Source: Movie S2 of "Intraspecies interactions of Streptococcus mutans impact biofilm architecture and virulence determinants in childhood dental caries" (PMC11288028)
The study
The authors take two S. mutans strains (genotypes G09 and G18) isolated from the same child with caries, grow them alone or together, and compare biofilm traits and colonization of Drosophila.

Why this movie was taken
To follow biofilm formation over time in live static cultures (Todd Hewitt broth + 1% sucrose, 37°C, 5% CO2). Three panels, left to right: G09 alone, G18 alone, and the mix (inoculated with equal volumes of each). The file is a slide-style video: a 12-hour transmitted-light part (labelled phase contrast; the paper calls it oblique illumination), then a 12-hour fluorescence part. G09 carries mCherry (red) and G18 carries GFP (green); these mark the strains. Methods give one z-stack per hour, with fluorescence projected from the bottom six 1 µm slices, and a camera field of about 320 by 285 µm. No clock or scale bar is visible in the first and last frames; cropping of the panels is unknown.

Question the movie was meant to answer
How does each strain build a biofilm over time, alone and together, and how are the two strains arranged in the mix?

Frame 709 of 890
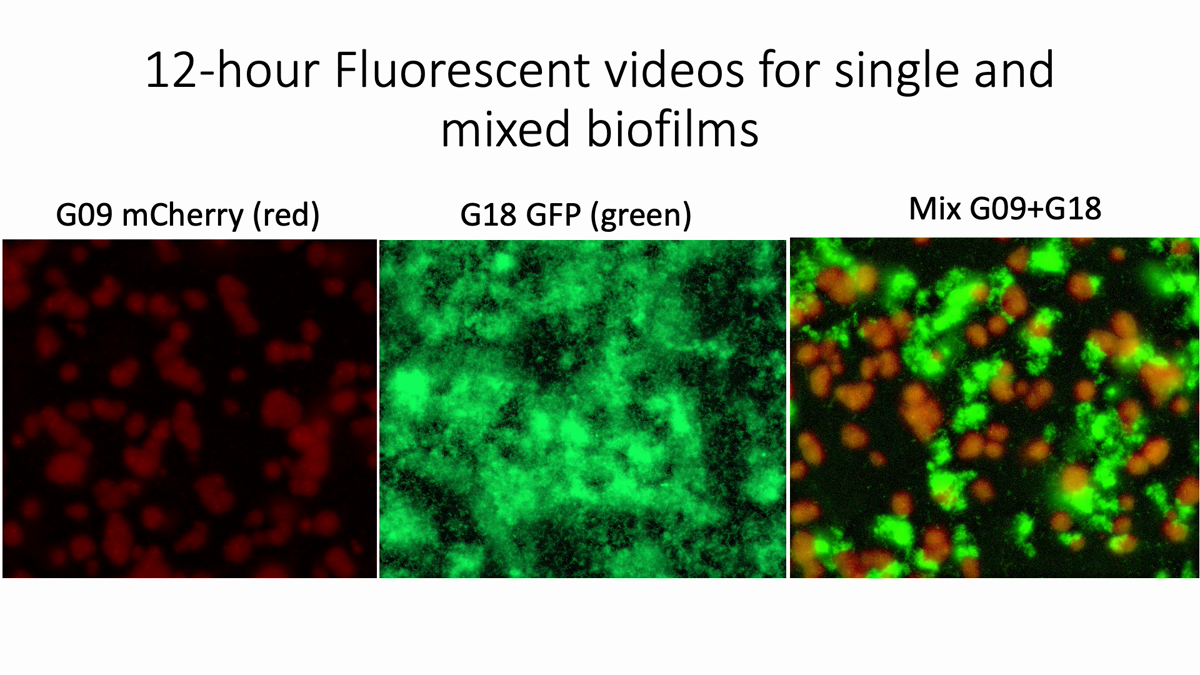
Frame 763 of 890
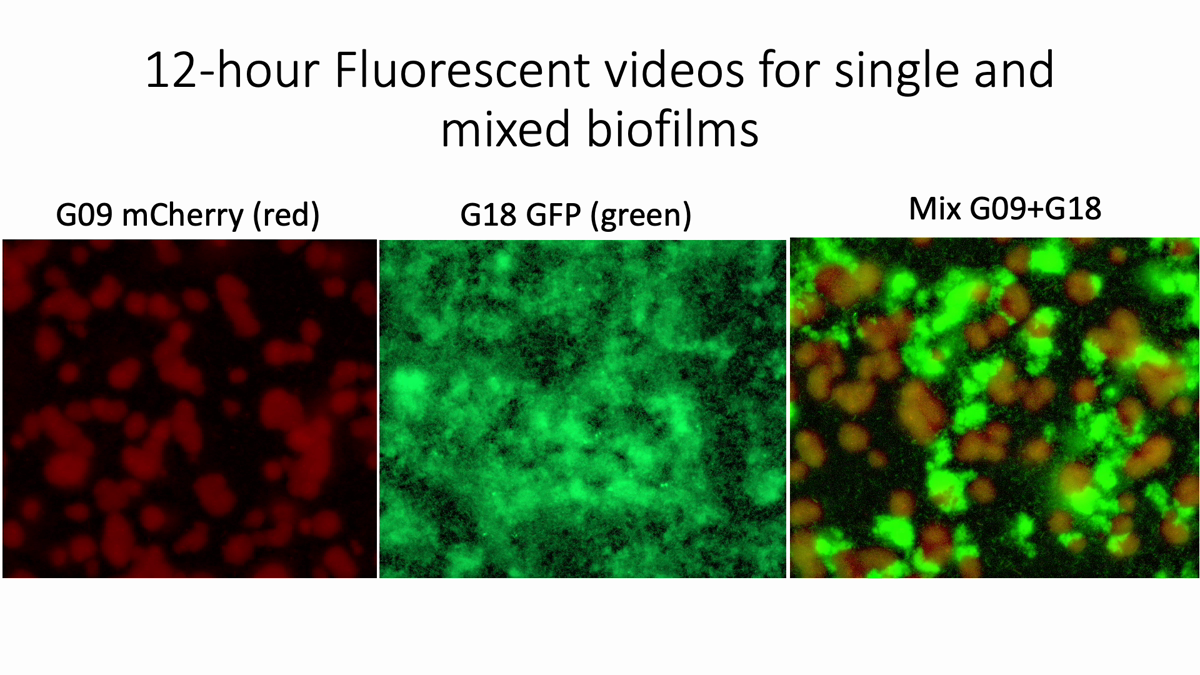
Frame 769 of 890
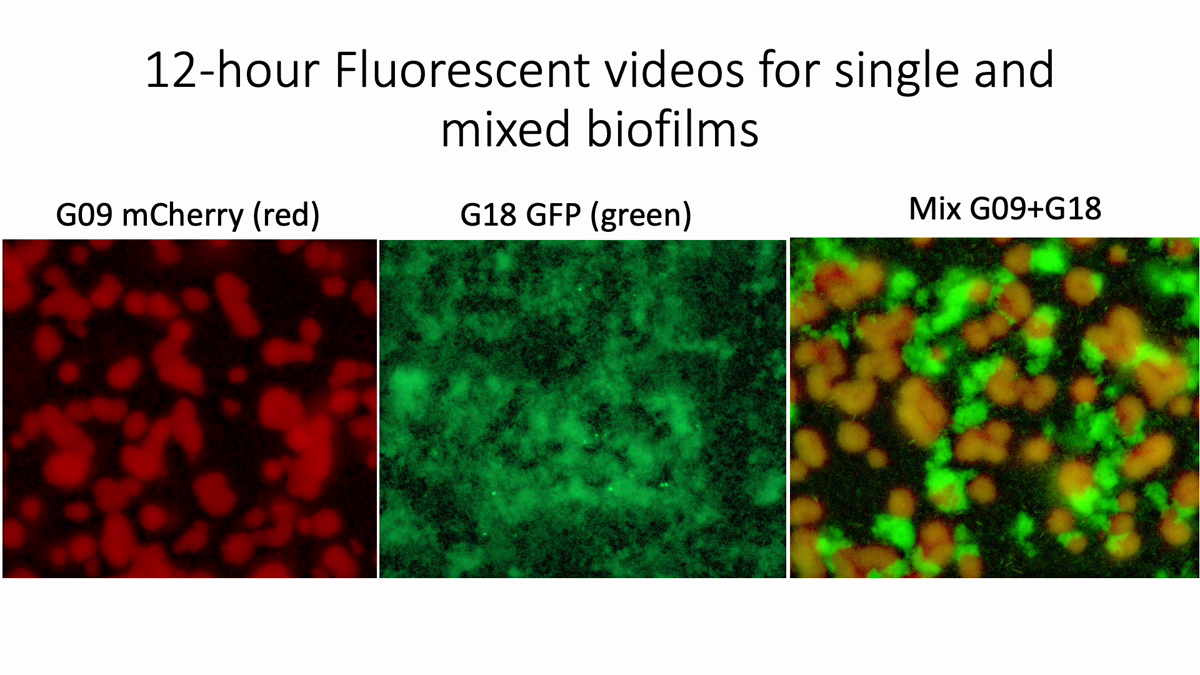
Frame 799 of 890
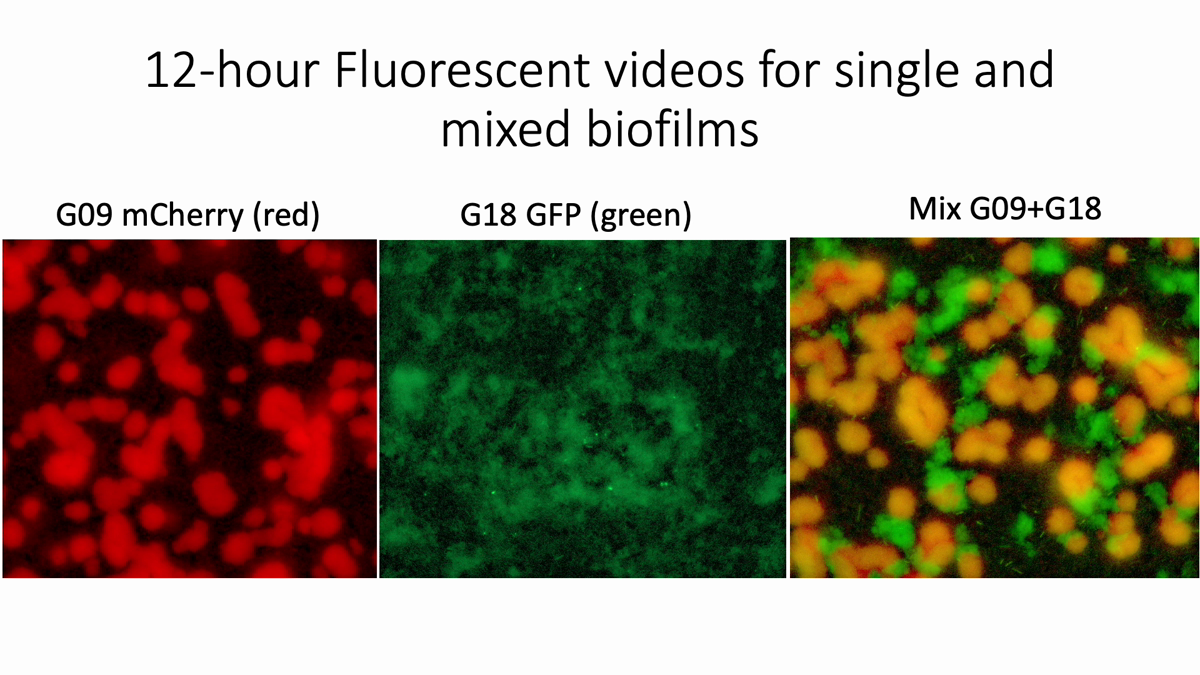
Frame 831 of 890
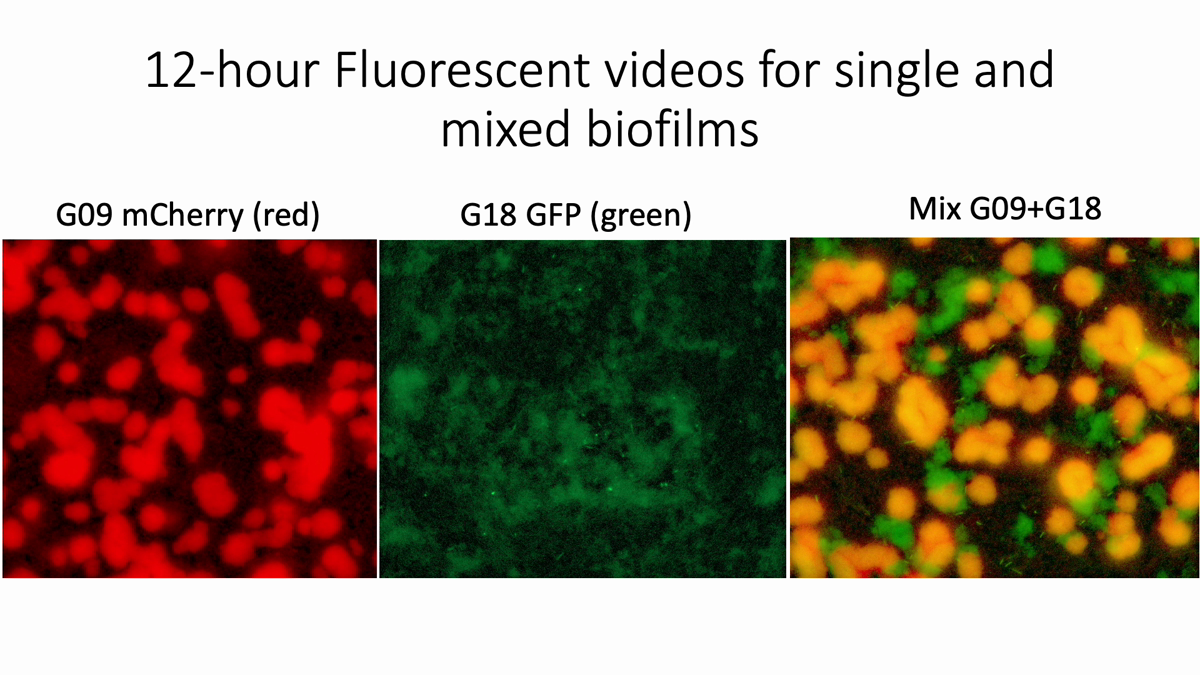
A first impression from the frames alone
The two strain reporters reverse in sequence, one hour later in the mix than alone. Seen: G18's GFP peaks and then fades in patches that keep their places. G09's mCherry per area dips while mounds widen, then rises strongly as widening slows. The notes place both turns about one hourly picture later in the mix. Established: GFP and mCherry both need oxygen to mature, and EGFP is dimmed by acid that mCherry tolerates. Inference: a whole-culture sequence could explain this. Fast growth draws down oxygen, so mCherry is diluted. Acid then dims GFP, and oxygen returns as growth stops, so stored mCherry matures. The later turn in the mix would reflect slower total acid production or oxygen use. If so, strain brightness reports chemistry more than abundance.

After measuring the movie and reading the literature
Colour tags dim and brighten apart from growth
In one filmed field per culture of tooth-decay bacteria, the green tag of one strain peaks and fades in place while the red tag of the other dips and then brightens as growth slows, so brightness is a poor count of each strain; both turns are one hourly picture later in the mixed culture, for a reason not established.

What this film cannot test comes first: oxygen and pH were not measured in these wells, raw intensities are absent, and there is one field per culture. The replicated GFP curves do not repeat the one-hour delay of the mix against G18.

Two Streptococcus mutans strains from one child were followed hourly, G09 with red mCherry and G18 with green GFP. The observed sequence is real in the pixels. G18 peaks at hour 7 alone in 80 of 88 tiles and at hour 8 in the mix in 28 of 28, then fades to 27% of peak alone by hour 12. Patches keep their places and transmitted-light texture does not fall. G09 mounds dim by about a fifth at hour 7 alone (57 of 57 mounds) and hour 8 in the mix (53 of 54), then brighten strongly. In the dip hour mounds widen by a third while summed red is unchanged, as dilution of a fixed pool would give if display is linear.

The green fade is already published. The Fig S5 caption gives a G18 peak at 7-8 hours with rising mCherry and falling GFP, and the text suggests acid. In Fig 4 G09 carrying GFP also peaks and fades as acidity climbs, so the fade follows the reporter. Acid is not all: GFP partly recovers after 22 hours while the acid signal rises again.

The red course is visible in Fig S5 D but I found no remark on it. Temporary oxygen shortage that stops mCherry maturing is the best inference. It matches E. coli cultures with oxygen sensors. Two results weigh against it: larger mounds do not dip more, and recovery begins while mounds still widen. Changed expression or an undisclosed display change remains possible.

The delay is unexplained. G09 mounds in the mix run about an hour behind, which suggests plain growth lag. But transmitted-light texture in the mix is not late, and G18 green rises only about half an hour late before fading a full hour late. Well-to-well difference or a strain interaction cannot be told apart with one field each.

What stands is a caution for this movie: red overtaking green is not by itself evidence that G09 overtakes G18. Plating at 16 hours, in another experiment, gives similar shares in the mix, and residual crosstalk probably adds green to red mounds. I judge it a new case of a known reporter effect, partly in the source paper.

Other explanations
1. Display rescaling, exposure or gain differing between pictures, for the mCherry dip: about 15%. For: very uniform dip (interquartile range 0.80-0.83 alone, 0.81-0.84 mix); no raw data. Against: background texture in the G09 panel does not fall at hour 7 (1.13 to 1.29), weak in compressed video; in the mix the dip comes at a different hour while G18 green rises.

2. Rolling ball, unmixing or maximum projection: about 10%. For: all were used and mounds merge. Against: dip not tied to mound size; same pixels recover within an hour; present in G09 alone without GFP.

3. Focus or drift: about 5%. For: relative sharpness falls from 0.169 to 0.146 over the dip alone. Against: that is part of a smooth decline from hour 3 to 10 with no reversal when brightness recovers; shifts below 1 px.

4. Photobleaching of GFP: about 3%. Against: GFP rose for 7 h under hourly imaging and partly recovers late in Fig 4B.

5. Loss or replacement of G18: about 5%. Against: texture and pattern persist; 16 h plating of the mix gives similar counts of both strains, a different experiment with differently marked strains.

6. Changed expression or plasmid copy number with a stable protein piling up, instead of oxygen, for mCherry: about 25%. Not excluded.

7. Delay from a strain interaction on acid or oxygen: about 20%, raised because the transmitted-light check does not show the mix growing late. Against: replicated Fig 4B shows no GFP delay of the mix against G18, and end-point pHrodo in Fig 2C is higher in the mix than in G09, opposite to a lasting slower acidification.

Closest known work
Nearest: PMC4012768 (opened at passages). E. coli microtiter cultures with oxygen sensors: stagnation then a sharp rise of fluorescence is called typical of temporary oxygen limitation, stored protein maturing at stationary phase. Same shape as the mCherry course; not a biofilm, not Streptococcus.
PMC11288028 (source; opened): same GFP peak and fade, same acid idea, mCherry rise read as G09 predominating.
PMC6037777 (opened at passages): in E. coli flow biofilms GFP and mCherry part from biomass through oxygen shortage, mCherry first; describes levelling off, not a dip and recovery.
PMC3585301 (opened at passages): pH-sensitive surface GFP in S. mutans; cells aerated 1 h so that the fluorophore would form. Cites Hansen et al. 2001 (S. gordonii GFP at low pH and low oxygen), not found as open text and not read.
PMC4914982 (search result only): GFPs lose brightness in acid.
Left as new: only the brief mCherry dip with flat summed signal in S. mutans, and its one-picture delay in the mix, in one field each.

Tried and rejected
Drift and focus: no break at the turns. Size-dependent subtraction: dip not tied to mound size. Bleaching: late recovery in Fig 4B. Loss of G18 cells: texture persists. Gain change: no sign in background texture, weak test. Growth lag as the settled cause of the delay: tested in transmitted light and in G18 green; no lag and a partial lag, so its probability was lowered. Mound green in the mix as G18: green/red in cores is 0.51-0.65 over hours 6-12 while G18 patches fade, so probably crosstalk left after unmixing; excluded. Gamma test: the flat summed red depends on linear display. First attempt to open Movie S1 used a wrong file name.

